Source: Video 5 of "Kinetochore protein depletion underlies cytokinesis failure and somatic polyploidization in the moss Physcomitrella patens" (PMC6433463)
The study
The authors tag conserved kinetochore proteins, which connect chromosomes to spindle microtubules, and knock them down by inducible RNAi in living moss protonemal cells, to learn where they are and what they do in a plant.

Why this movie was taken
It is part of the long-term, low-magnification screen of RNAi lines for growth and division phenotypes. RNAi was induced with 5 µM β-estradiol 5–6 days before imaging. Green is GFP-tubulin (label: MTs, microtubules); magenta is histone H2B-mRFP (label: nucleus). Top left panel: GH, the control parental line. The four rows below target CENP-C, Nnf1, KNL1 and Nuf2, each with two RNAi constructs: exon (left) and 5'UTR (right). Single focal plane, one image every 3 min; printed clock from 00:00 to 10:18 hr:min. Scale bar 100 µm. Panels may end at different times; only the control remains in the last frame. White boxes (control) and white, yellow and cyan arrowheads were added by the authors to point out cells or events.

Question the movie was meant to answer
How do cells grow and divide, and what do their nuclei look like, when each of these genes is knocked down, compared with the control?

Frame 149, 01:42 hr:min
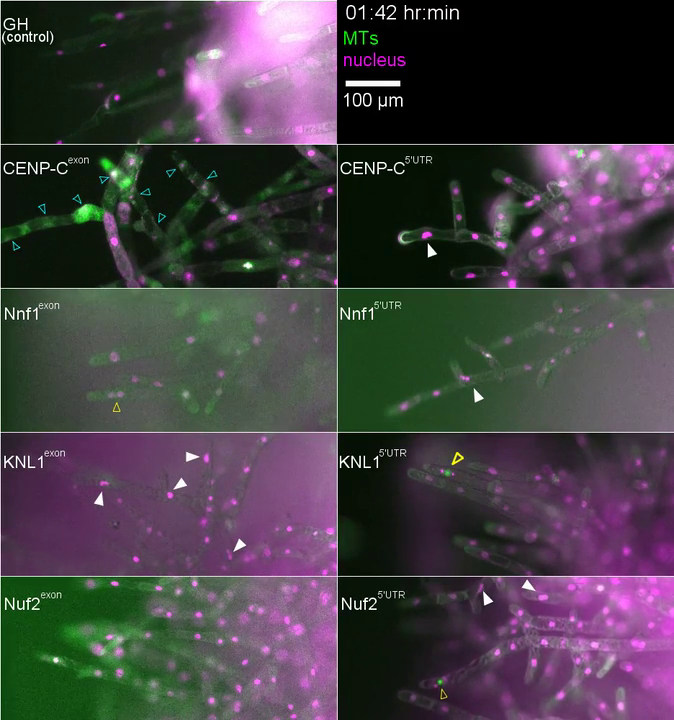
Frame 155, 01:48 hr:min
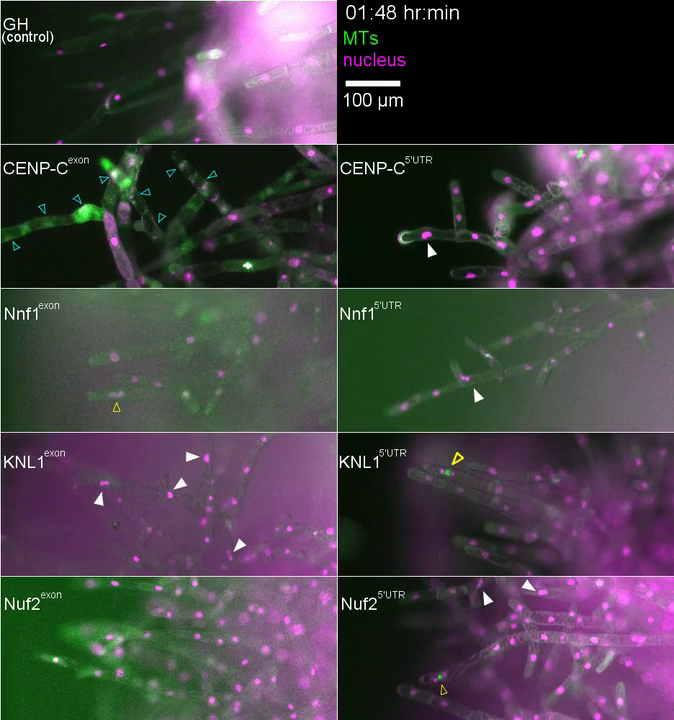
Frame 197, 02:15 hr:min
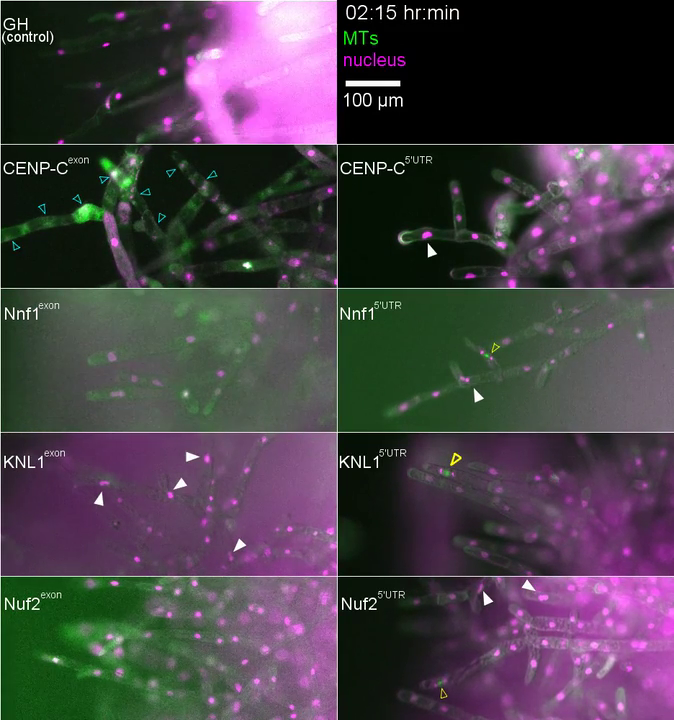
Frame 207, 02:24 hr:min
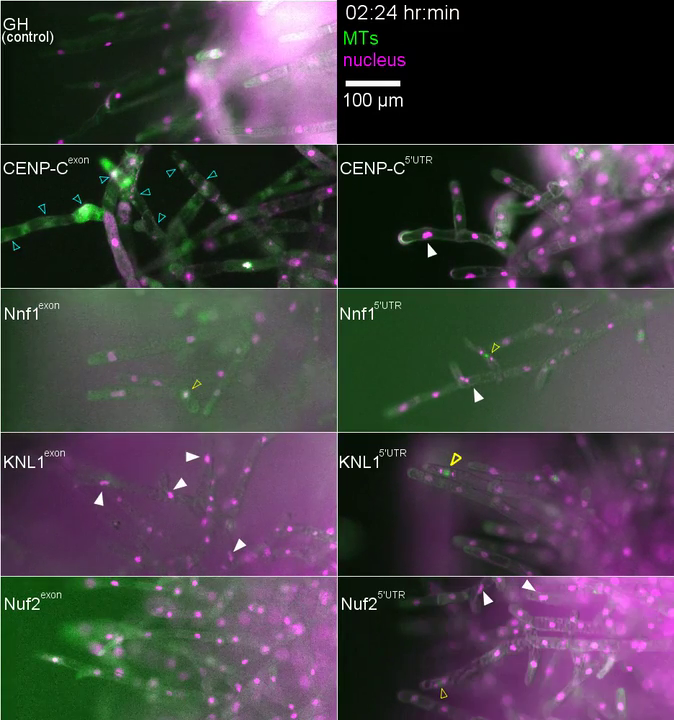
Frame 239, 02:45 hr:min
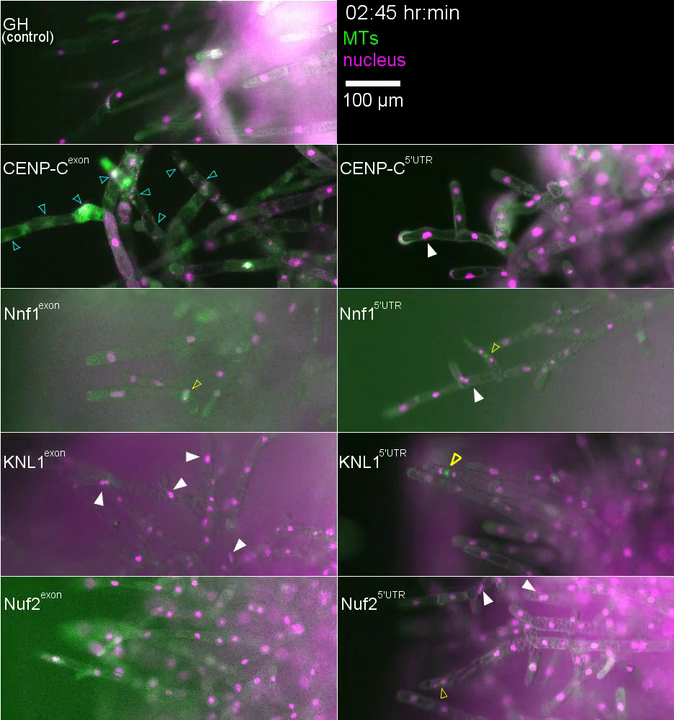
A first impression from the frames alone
Cytokinesis appears to fail after an almost normal-length mitosis. The marked KNL1 cell took about 30 min from tubulin gathering to segregation, close to the control's 12–25 min, yet its midzone tubulin lasted about 90 min and its nuclei later came together. Nuf2, Nnf1 and CENP-C cells with similar ends had been delayed for one to three hours. A long mitotic delay therefore does not seem necessary for failed cytokinesis. Inference: chromatin left in the midzone, or a more direct role of KNL1 after anaphase, could separate the two defects. This is one cell, and missegregation is not resolved.

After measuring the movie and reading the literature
Uneven chromosome splitting precedes failed division in moss
One moss cell depleted of the kinetochore protein KNL1 pulled its chromosomes apart raggedly after only a modest delay and then seemed not to build a wall between its nuclei, a failure the authors already marked in this movie and explained for related genes.

In moss, a wall normally forms between daughter nuclei inside the phragmoplast, a microtubule array that widens across the cell. The reader asked whether one KNL1-depleted cell failed at this step without a long mitotic delay, and whether that separates the two defects.

What cannot be tested comes first. There is no wall dye, no KNL1 duration series, no rescue and no experiment that delays mitosis without missegregation. Everything below on KNL1 failure rests on one cell.

Apparent failure is seen. After segregation the marked cell's midzone tubulin persists for about 95 min as a compact patch that never widens, then the nuclei approach and remain together. The second KNL1 cell makes a widening plate and its nuclei stay apart. Two controls also separate cleanly.

The timing claim holds only in narrowed form. Spindle tubulin gathers at about 00:54, chromatin first leaves the plate at 01:21, and two masses are clear only at about 01:34-01:37. That is 27 to 40 min, against 18-24 min in controls. Five of five other marked cells with a usable bound spent over an hour in mitosis; two more could not be timed. An hour-long delay was therefore not needed in this one cell.

The reader's reason for separating the defects is weaker. Chromatin leaves one side first and forms an irregular band across the midzone for about 12-15 min, whereas the second KNL1 cell separates within one interval. The masses stay unequal at 1.7-2.9 to 1. This ratio is not decisive alone, since controls reach 1.6-1.8 in single frames and the second cell 1.5. Individual lagging chromosomes are not resolved.

The paper already annotates this cell: yellow arrowheads in Video 5 mark missegregation and cytokinesis failure, and its summary lists both for KNL1. In CENP-A, CENP-X and SKA1 lines, chromatin lingering in the midzone was followed by failure in 96% of cells. Videos 7 and 8 show three such cells, none KNL1. The authors considered and disfavoured a direct cytokinesis role. Mitotic duration is plotted, but not against outcome and not for KNL1. Published SKA1 durations differ between the two figures, so they do not establish failure after short mitosis.

Untested: that lagging chromatin caused this failure, that no wall formed, and that KNL1 loss weakens the checkpoint. What remains new is the timing of a single cell.

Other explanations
1. Direct KNL1 role in cytokinesis: about 5%. For: 1 cell failed after a modest delay. Against: that cell segregates raggedly, and the paper reports failure for six other targets, only when lagging chromosomes were present. The second cell divides, but its knockdown level is unknown, so it is weak evidence. Needed test (failure with clean segregation): none seen.
2. Mitotic delay itself causes failure: about 5%. For: 5 of 5 other marked cells with a usable bound were delayed over 1 h, and this cell was slower than controls (27-40 against 18-24 min). Against: this cell's delay is small; in the paper failure tracks midzone chromatin time. Duration is not plotted against outcome per cell.
3. No failure, nuclei overlapping in projection or across an oblique wall: about 5%. For: single plane, worsening haze, no wall dye. Against: no wide plate; nuclei cross the former midzone and stay in contact over 1 h, while the neighbour's stay apart.

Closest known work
Nearest, opened: PMC6433463, the source. Same cell marked, same phenotype, same proposed cause. Left as new: only the timing of this one KNL1 cell against the other marked cells.
PMC12526889 (opened at passages): Arabidopsis kinetochore and checkpoint map including KNL1; no test of delay against cytokinesis in the passages read.
PMC11074315 (abstract only): alpha-Aurora at the phragmoplast midzone; a different regulator.
PMC12708537 (abstract only): Physcomitrella division-gene screen; different question.

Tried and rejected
First crop missed the cell. Crops in checks missed the marked Nnf1 cells; a check replaced them. I dropped my first claim that a twofold mass ratio by itself proves missegregation, because controls reach 1.6-1.8 in single frames. I dropped 'SKA1 mitosis is only modestly longer': Figure 2-figure supplement 1B shows a mean near 20 min but figure supplement 2B a mean near 60 min. Midzone magenta after frame 139 was rejected as compression pattern. Frames 243 and 499 have colour-channel glitches and were not used. Searches found nothing closer.

